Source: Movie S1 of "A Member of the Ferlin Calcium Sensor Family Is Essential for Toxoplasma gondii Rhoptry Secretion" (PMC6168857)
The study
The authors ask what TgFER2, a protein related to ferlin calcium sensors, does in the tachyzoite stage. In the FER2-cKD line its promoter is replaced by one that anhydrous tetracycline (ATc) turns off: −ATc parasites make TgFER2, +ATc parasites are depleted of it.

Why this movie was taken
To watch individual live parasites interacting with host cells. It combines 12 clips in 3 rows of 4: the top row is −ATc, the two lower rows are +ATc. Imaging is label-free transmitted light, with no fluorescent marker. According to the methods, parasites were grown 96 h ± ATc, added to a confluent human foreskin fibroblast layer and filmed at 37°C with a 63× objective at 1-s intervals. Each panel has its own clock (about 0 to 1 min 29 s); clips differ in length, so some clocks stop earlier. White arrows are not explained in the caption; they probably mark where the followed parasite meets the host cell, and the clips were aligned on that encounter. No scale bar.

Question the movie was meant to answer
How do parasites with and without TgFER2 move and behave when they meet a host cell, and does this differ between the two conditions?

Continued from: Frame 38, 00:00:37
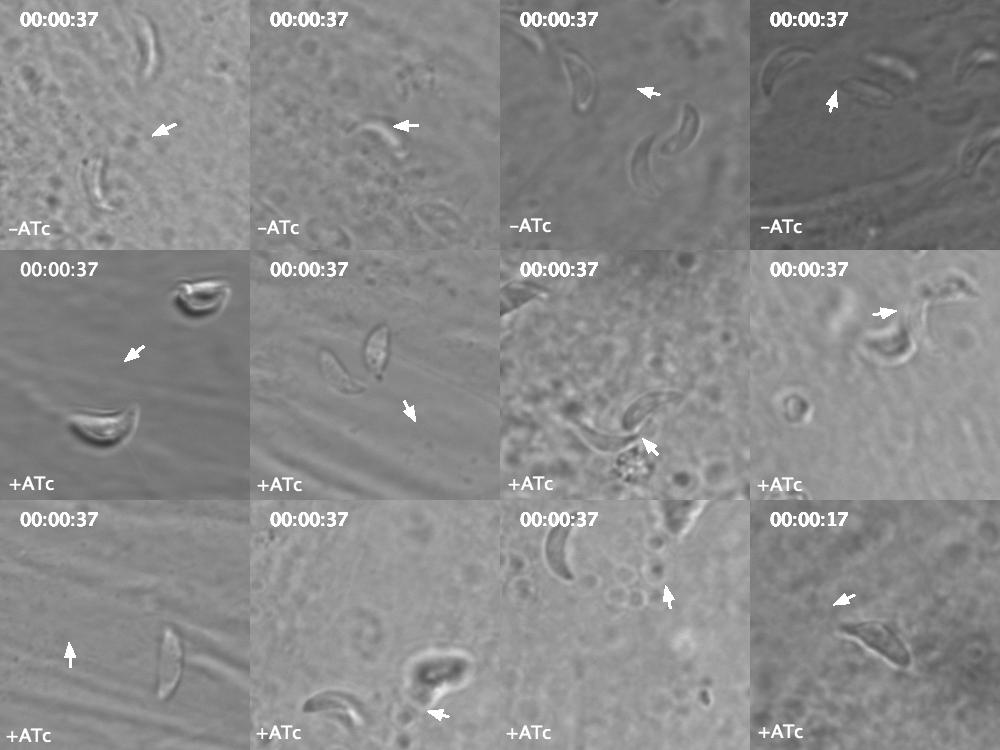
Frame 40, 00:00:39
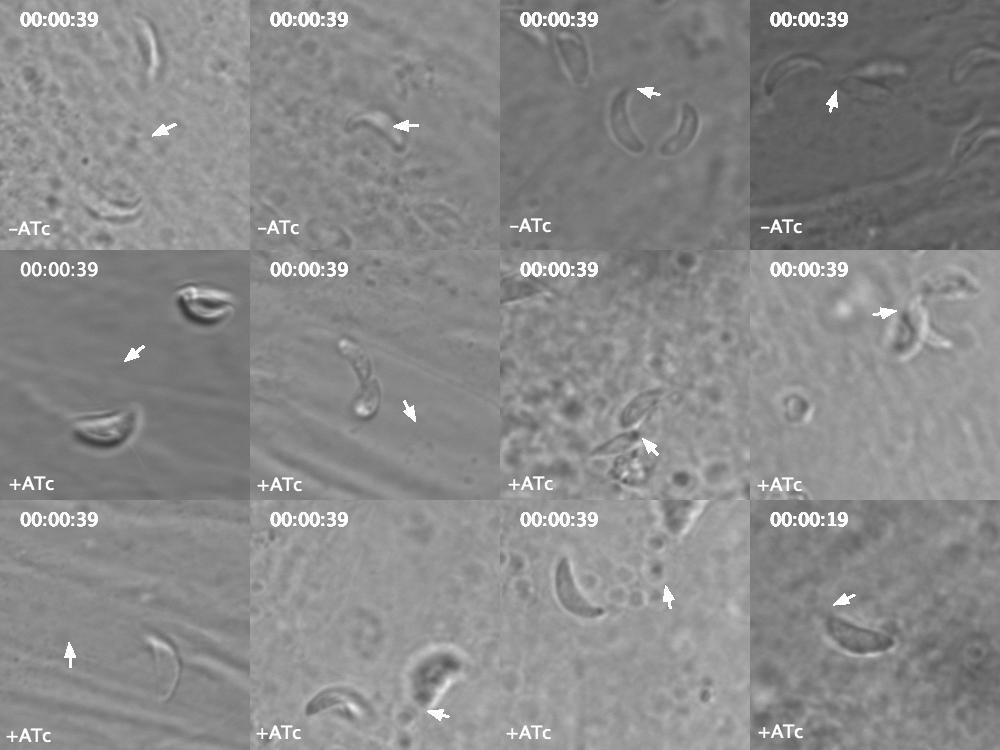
TgFER2-depleted parasites now bring one end onto their host targets and in one case hold it there, so attachment, the step just before penetration, appears to survive depletion. The +ATc parasite that had reached its arrow keeps that end fixed while its body swings from a long curve into a shorter, straighter profile by 39 s. Entry could shorten it, but no ring is resolved and no body emerges beyond the contact, so pivoting and tilting about an anchored end are likelier. Three other +ATc parasites swing one end to or almost to their arrows, including the late-starting one. Another glides about half a body length as a crescent.

A −ATc parasite flips its curvature at 38 s and reaches its arrow by 39 s after a similar distance, which fits helical gliding. The kinked −ATc parasite now has a broader part on one side of the bend and a slender part on the other. Passage through a junction could do this, but so could rolling, so entry is still unproven.

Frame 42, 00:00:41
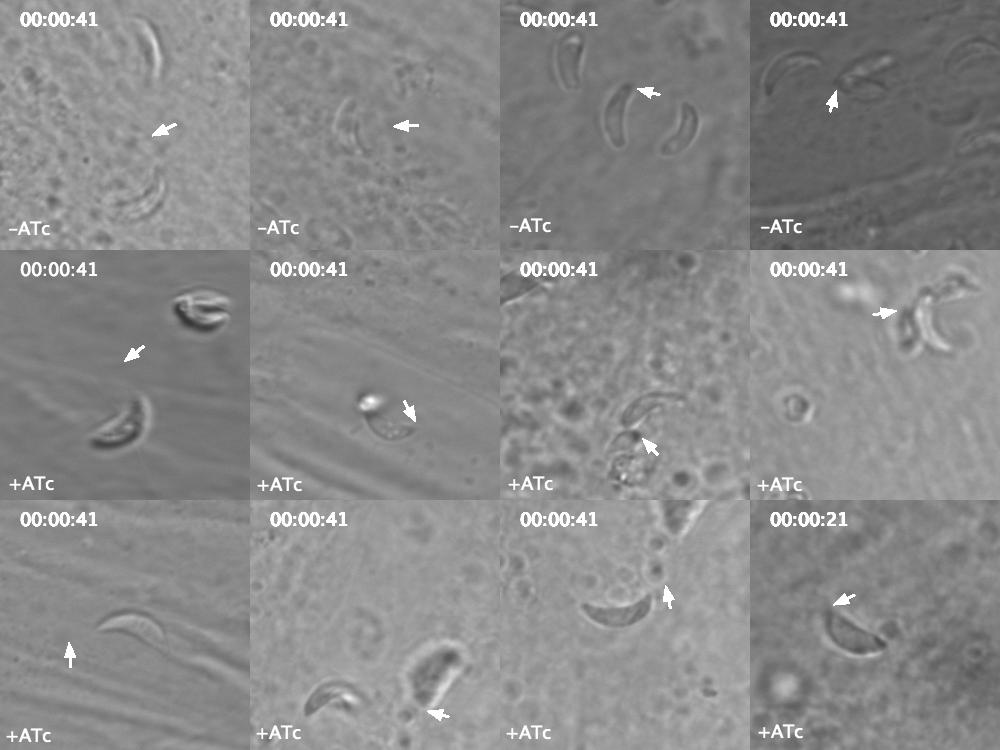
Parasites of both conditions glide along tight arcs just before settling on the host. The −ATc body that was kinked at its arrow at 39 s comes off that contact, smoothing into a faint arc by 40 s and lying as an evenly curved crescent, turned by roughly a quarter turn, at 41 s. Its whole length stays visible and no part disappears at the arrow, so circular gliding on the surface explains the move better than passage through a moving junction. The kink was probably a rolling body partly lifted off the host. A different −ATc parasite has kept one tip by its arrow since about 35 s with its full-length body still outside, while a neighbour slides across it.

TgFER2-depleted parasites glide just as well. Two crescents sweep along curved paths, each turning markedly while keeping its shape. One brings its leading end almost to its arrow, as expected for circular gliding on secreted adhesins. The late-starting parasite now touches its arrow with one end, and another +ATc parasite nearly does as its neighbour rears up. Several contacts are only seconds old, so penetration is not yet tested.

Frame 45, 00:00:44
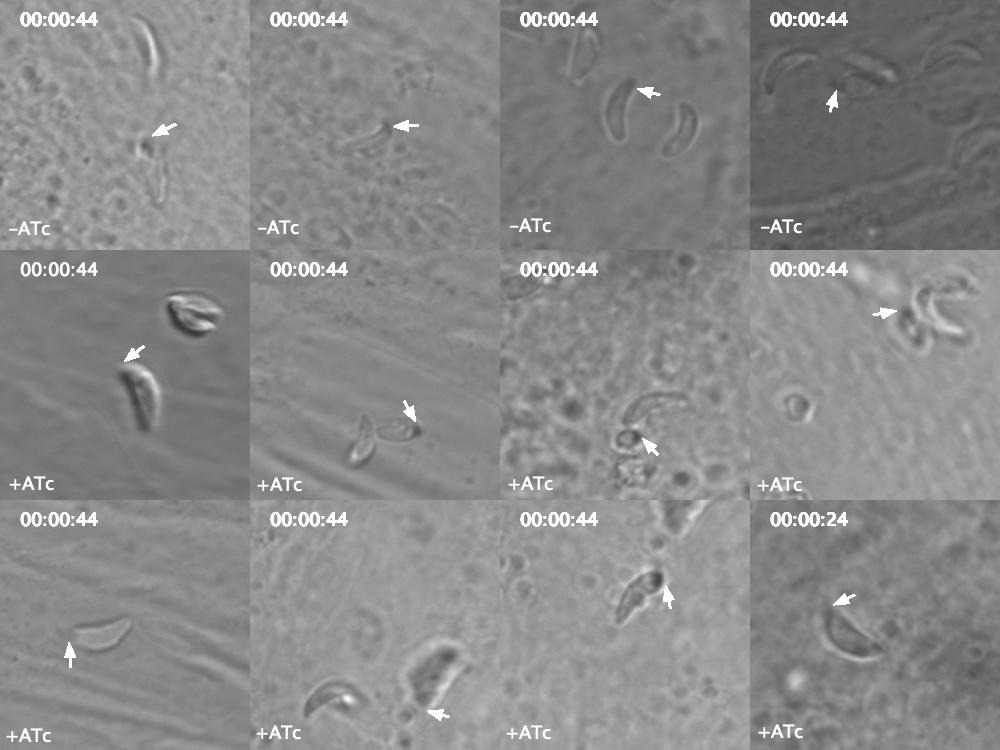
Parasites of both conditions have brought one end onto their host targets almost together. This near-synchrony at 42-44 s comes from how the clips were aligned, not from a shared trigger. Three TgFER2-depleted parasites glide in between 41 and 43 s: one swings from a crescent to a straighter, steeper posture, one slides up to its arrow, and one turns to press a dark, rounded end against it. A fourth keeps its tip at the mark, where a dark cap appears, while its neighbour drops flat. A fifth, anchored by one end since about 38 s, foreshortens to a compact disc, probably by standing up on that end. Depletion therefore leaves approach and end-on contact working, so any block would have to lie later.

Two faint −ATc crescents also swing back and touch their arrows. By 44 s one shows a small dark knob at the arrow, joined through a sharp narrowing to a slender body trailing behind, and the other has a dark tip. The knob and neck could be the first penetration through a moving junction. A dark tip alone is not enough to show it, because depleted parasites have one too.

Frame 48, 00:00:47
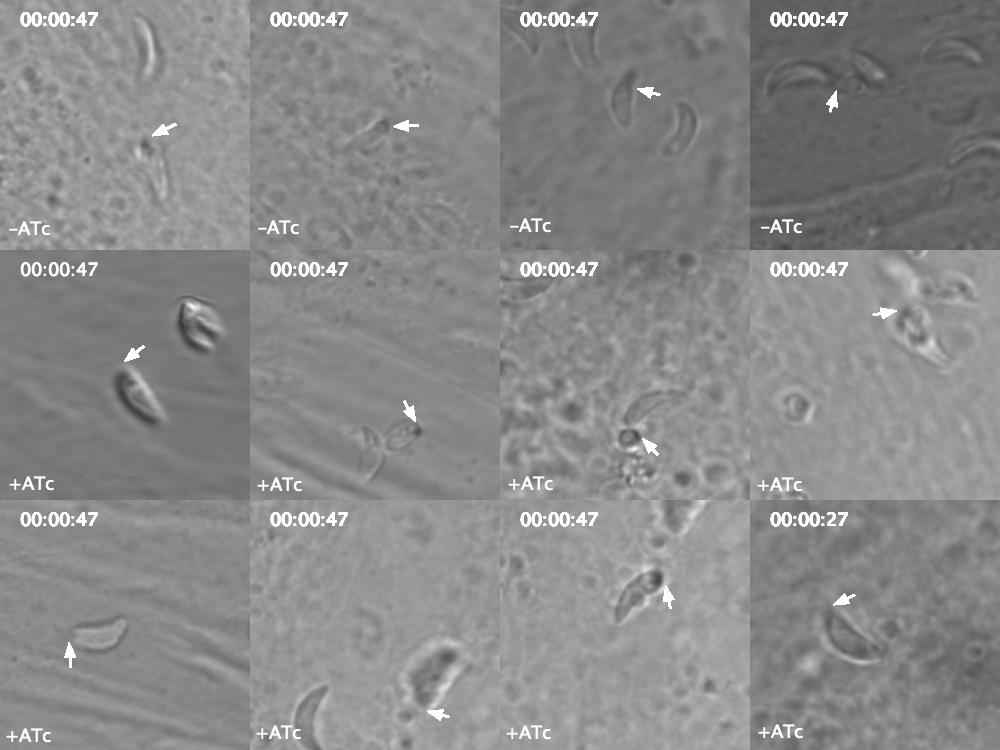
The two conditions are starting to diverge at the host contact: −ATc parasites have probably begun penetrating, while TgFER2-depleted ones remain held by one end. The −ATc crescent whose tip lay at its arrow at 44 s moves forward steadily, and by 47 s a narrow, darker front lies beyond the arrow with the broader body behind. That shape fits passage through a moving junction, although no ring is resolved and sliding with a roll remains possible. On another −ATc parasite the knob and narrow neck persist at the arrow, making momentary bending less likely. A third −ATc parasite, beside its arrow since about 35 s, now has clearly less body outside, roughly 60% of its length at 43 s, as a longer crescent from a neighbouring position slides its end up to the same mark.

Several +ATc parasites keep one end at the arrow without comparable advance. One swings its free end sideways around that contact, two others barely move, and a neighbour elsewhere sweeps upright, so motility continues. Depletion therefore seems to spare attachment and might block a later step such as rhoptry secretion, but 3 s of stalling is too short to establish failed entry.

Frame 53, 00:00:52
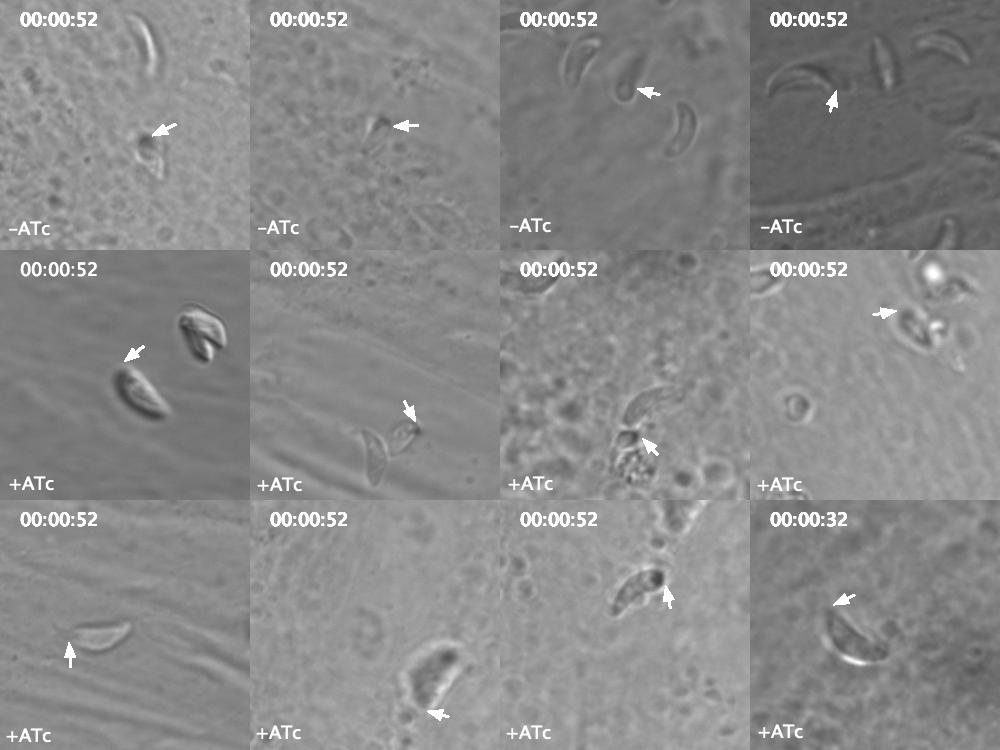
All four marked −ATc parasites are now probably entering, while TgFER2-depleted ones stay anchored at the surface. In the clearest −ATc case, the body slides forward past a fixed point at its arrow: at 47 s only a narrow front lay beyond it, and by 52 s most of the parasite does, faint and blurred, with just a rounded rear left at the contact. Motor-driven passage through a moving junction explains this better than rolling, although no ring is resolved. In two other −ATc clips, the trailing body shortens toward the arrow as the dark front there enlarges, one folding into a sharp bend. In the fourth, only a small rounded remnant, about a third of the original length, remains at the mark by 51-52 s. Tilting could contribute, but not at a fixed contact in every clip.

Most +ATc parasites keep long bodies outside, one end at or near the arrow, with only slight rolling or reshaping. One stays compact, as it has since about 43 s, so tilting and partial entry cannot be separated there. Meanwhile, one neighbour glides out of view and another sweeps past an anchored parasite, so motility continues. Several contacts have now stalled for about 8 s, strengthening the case for a block after attachment, possibly in rhoptry secretion, which these images cannot show directly.

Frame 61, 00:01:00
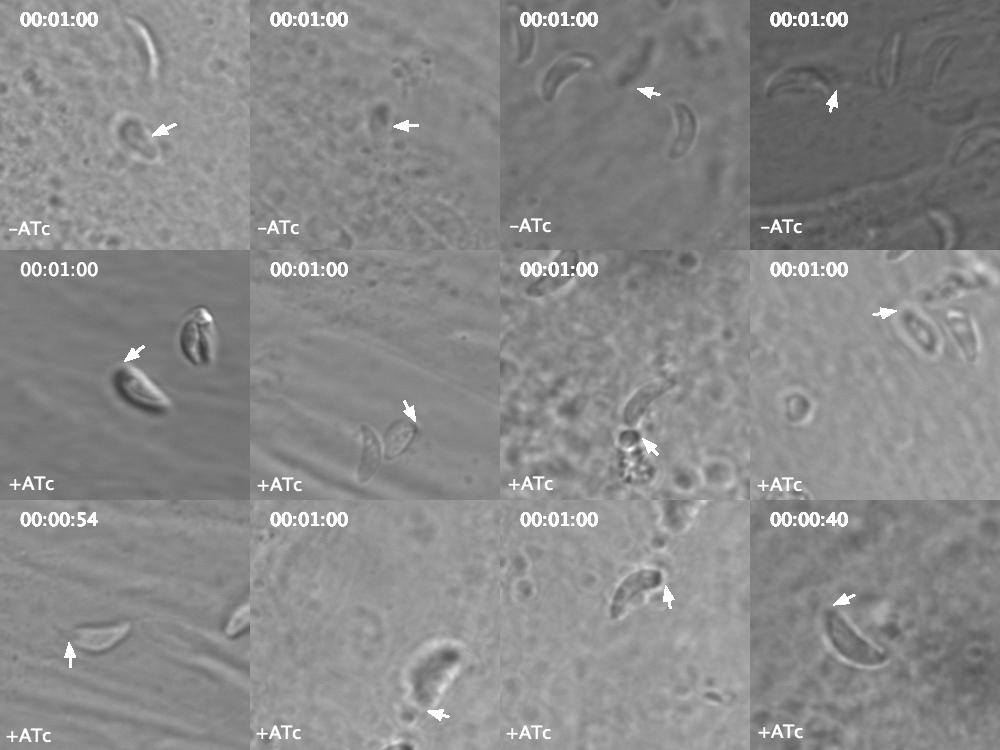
All four marked −ATc parasites have probably completed or nearly completed entry, while the TgFER2-depleted ones have not. In the clearest case, the rounded rear left at the contact at 52 s has cleared it by about 56 s, and the faint, blurred body now lies beyond the arrow. Entry there took roughly 10-12 s, in keeping with the seconds-scale, motor-driven passage reported in other work [PMC5101828]. In two other −ATc clips, the trailing body disappears by 54-56 s and a compact oval now sits past the arrow. In the fourth, the last remnant outside the contact has gone by about 55 s. The long crescent now reaching that arrow is another parasite, which slid in at 46-48 s and lies over the same place, so the entered body is hard to see.

The +ATc parasites make no such passage, some rolling or broadening slightly, for about 16 s since contact in several clips; one is still a compact knob at its arrow. A neighbour unfolds and swings a large arc beside an anchored one, so immobility is not general. This favours a block between attachment and penetration, with failed rhoptry secretion a leading guess. One +ATc clip stopped at 54 s and adds nothing further.

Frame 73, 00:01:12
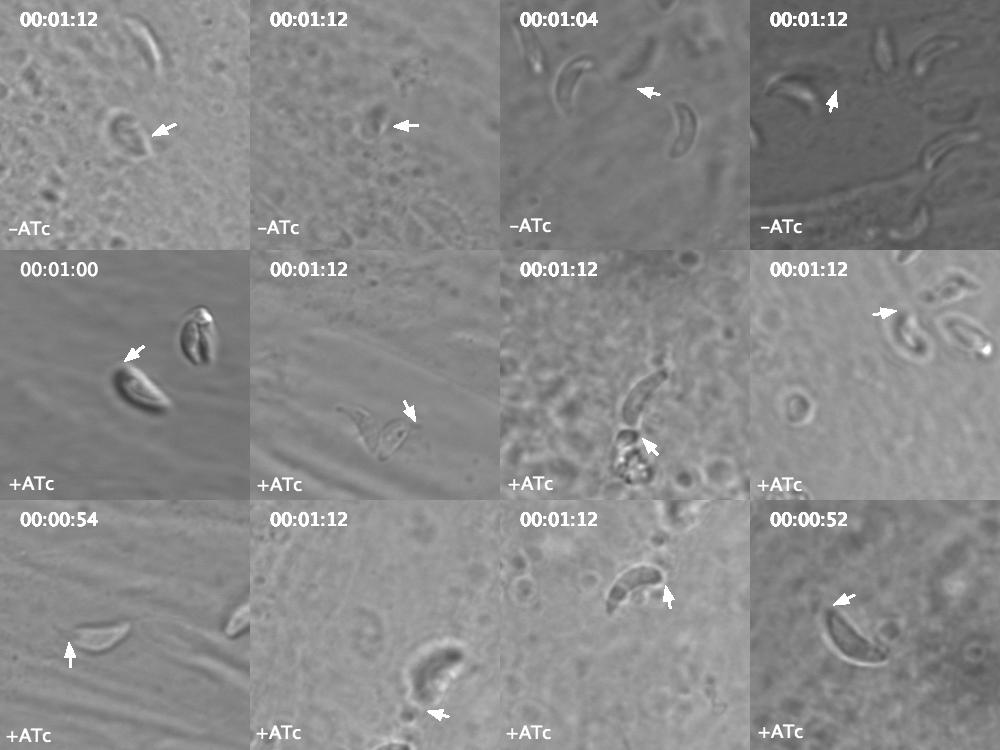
The TgFER2-depleted parasites now appear stably attached but unable to enter. In the +ATc clips still running, the marked bodies stay outside near their arrows, except that one remains too compact to judge, about 28 s after most made contact and more than twice the 10-12 s of −ATc entry. Some roll, one folds into a tighter bent profile, and in two the dark cap that formed at the contact fades or disappears, but none advances past its contact. Motility persists nearby: a neighbour twists, then swings from one side of an anchored parasite to the other between 70 and 72 s. A defect after attachment, probably in rhoptry secretion or junction formation, fits better than motor failure. In other work, parasites lacking the rhoptry factor RASP2 likewise move and secrete micronemes normally yet hardly invade [PMC6731292].

Among −ATc parasites, two compact bodies remain past their arrows, one broadening into a rounder shape, as expected for parasites settling in a vacuole, though tilt could contribute. In the fourth clip, the uninvolved crescent lying over the entry site draws its end away from the arrow from about 69 s, and no part of the parasite that entered reappears outside. One clip from each condition has stopped, at 64 s (−ATc) and 60 s (+ATc).

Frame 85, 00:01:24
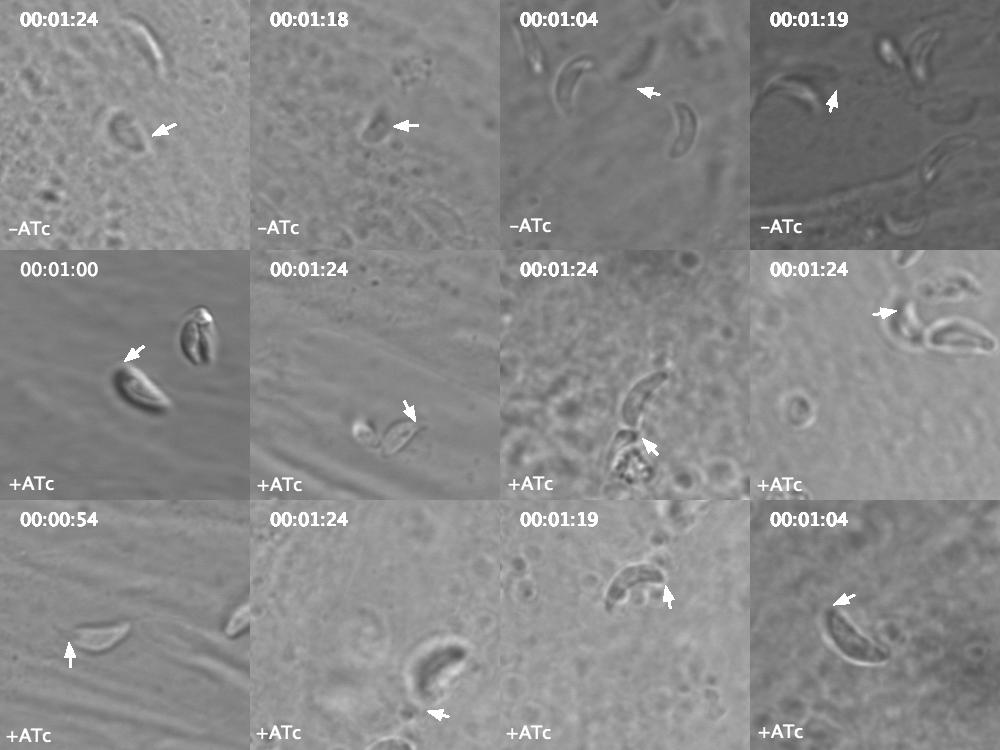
The TgFER2-depleted parasites still fail to enter about 40 s after contact, three to four times as long as the −ATc entries took. In the +ATc clips still running, each marked body remains with one end at or near its arrow. The late-starting one only rolls slightly, and another narrows as a neighbour swings flat against it. The one that had stood as a compact knob appears to lengthen again beside its arrow from about 76 s, so tilting probably explains its earlier shortening better than partial entry. None shortens progressively into the host. Motility persists in an unmarked +ATc parasite, which turns from a thin crescent to a broader profile by 78 s, then rears up almost end-on by 80-84 s. The motor and surface adhesion therefore still work, and the block most likely lies between attachment and penetration. Failed rhoptry secretion remains the leading guess, though junction assembly is not separately tested.

The −ATc parasites past two arrows stay compact and in place, as expected after internalization. In the fourth −ATc clip, the crescent over the entry site shifts farther from the arrow before filming stops at 79 s. A faint dark shadow stays beyond the arrow as it moves, which may be the entered parasite out of focus.

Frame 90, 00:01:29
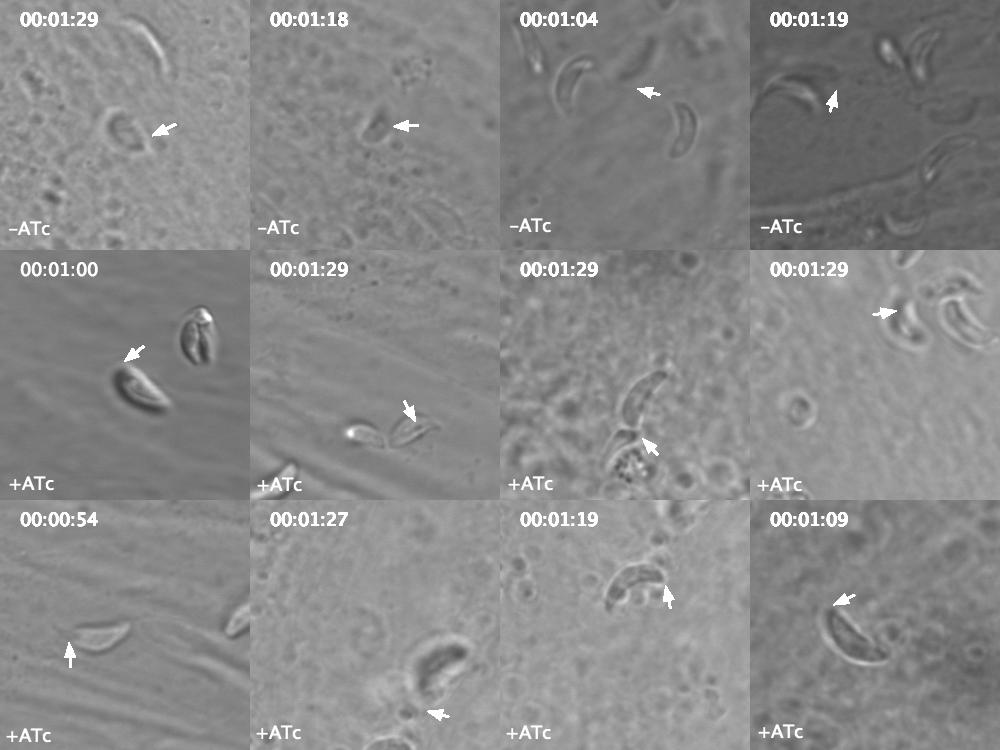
The TgFER2-depleted parasites end the movie attached but still outside, about 45 s after contact in the longest clips, over three times the clearest −ATc entry time. The late-starting +ATc parasite rolls into a slimmer crescent with its end still at the arrow. Another slips slightly along its axis as it narrows, but its nearly full-length body shows no constriction, so rolling or a short glide explains this better than penetration.

Motility is intact beside them: one +ATc neighbour swings from lying flat to a steep crescent within about 3 s, another lengthens with one bright end as if lowering itself, and a third moves into view. The −ATc parasite still being filmed stays compact past its arrow, consistent with internalization.

Overall, TgFER2 appears dispensable for gliding and attachment but needed for penetration. Failed rhoptry secretion, leaving no RON complex to build the junction, is the likeliest cause, though this movie cannot show it, and later entry is not excluded.

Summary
A tachyzoite glides when its actin-myosin motor pulls secreted adhesins rearward. From other work, it then invades by using rhoptry proteins to build a moving junction in the host membrane.

From 0 to 40 s, parasites in both conditions flexed, rolled, reared up and glided, so TgFER2 depletion spared the motor and probably most adhesin secretion. By 42-47 s, most followed parasites had one end at the marked host site, a synchrony created by clip alignment.

After that they diverged. In all four −ATc clips the body outside shrank toward a fixed point at the arrow from about 44 s and was gone from there by 54-56 s, so each parasite probably entered in roughly 10-12 s. One became a blurred body beyond its arrow, two became compact ovals, and the fourth was then hidden under an uninvolved crescent that had slid over the site. The +ATc parasites pivoted and rolled but mostly kept long bodies outside, for 45-50 s in the longest clips.

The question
The movie answers partly. Approach, gliding and end-on attachment look similar with and without TgFER2 (25-47 s). Penetration differs: all four −ATc parasites probably entered (44-56 s), while none of the eight +ATc parasites clearly did by the end of its clip.

The limits are the small, selected set of clips, unequal follow-up (one +ATc clip stops at 54 s), and the lack of a resolved junction or a marker separating inside from outside. The fourth −ATc entry is the least certain, because neighbours cross it. One +ATc body straddles its arrow at 89 s, and another was compact from about 43 s before it appeared to lengthen again, so rolling or tilting probably explains both. The defect lies after attachment; failed rhoptry secretion is a likely but untested cause, and loss of another rhoptry factor, RASP2, similarly blocks invasion with motility and microneme secretion intact [PMC6731292].

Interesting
1. A dark cap forms at the host contact at about 42-45 s in both conditions. In −ATc clips it enlarges as the body passes; in two +ATc clips it fades by about 67-75 s without advance. It could be an apical end pressing into the host, with depleted parasites making an abortive attempt. Confidence is low to moderate, because tilt or focus could darken a tip. Label the apical complex and host membrane, and test for injected rhoptry protein in host cells.

2. Depleted parasites stay anchored by one end for tens of seconds while rolling or swinging. Adhesion may therefore hold without a junction, with the motor still active. Confidence is moderate for anchoring, low for its mechanism. Detachment under flow and AMA1-RON imaging would test it.

3. Two −ATc parasites look shorter and rounder after probable entry, persisting to 78 and 89 s. They may relax or be reshaped inside a new vacuole. Confidence is low to moderate, since tilt also shortens an outline. Three-dimensional imaging with a fluorescent parasite and a vacuole membrane marker would separate these.

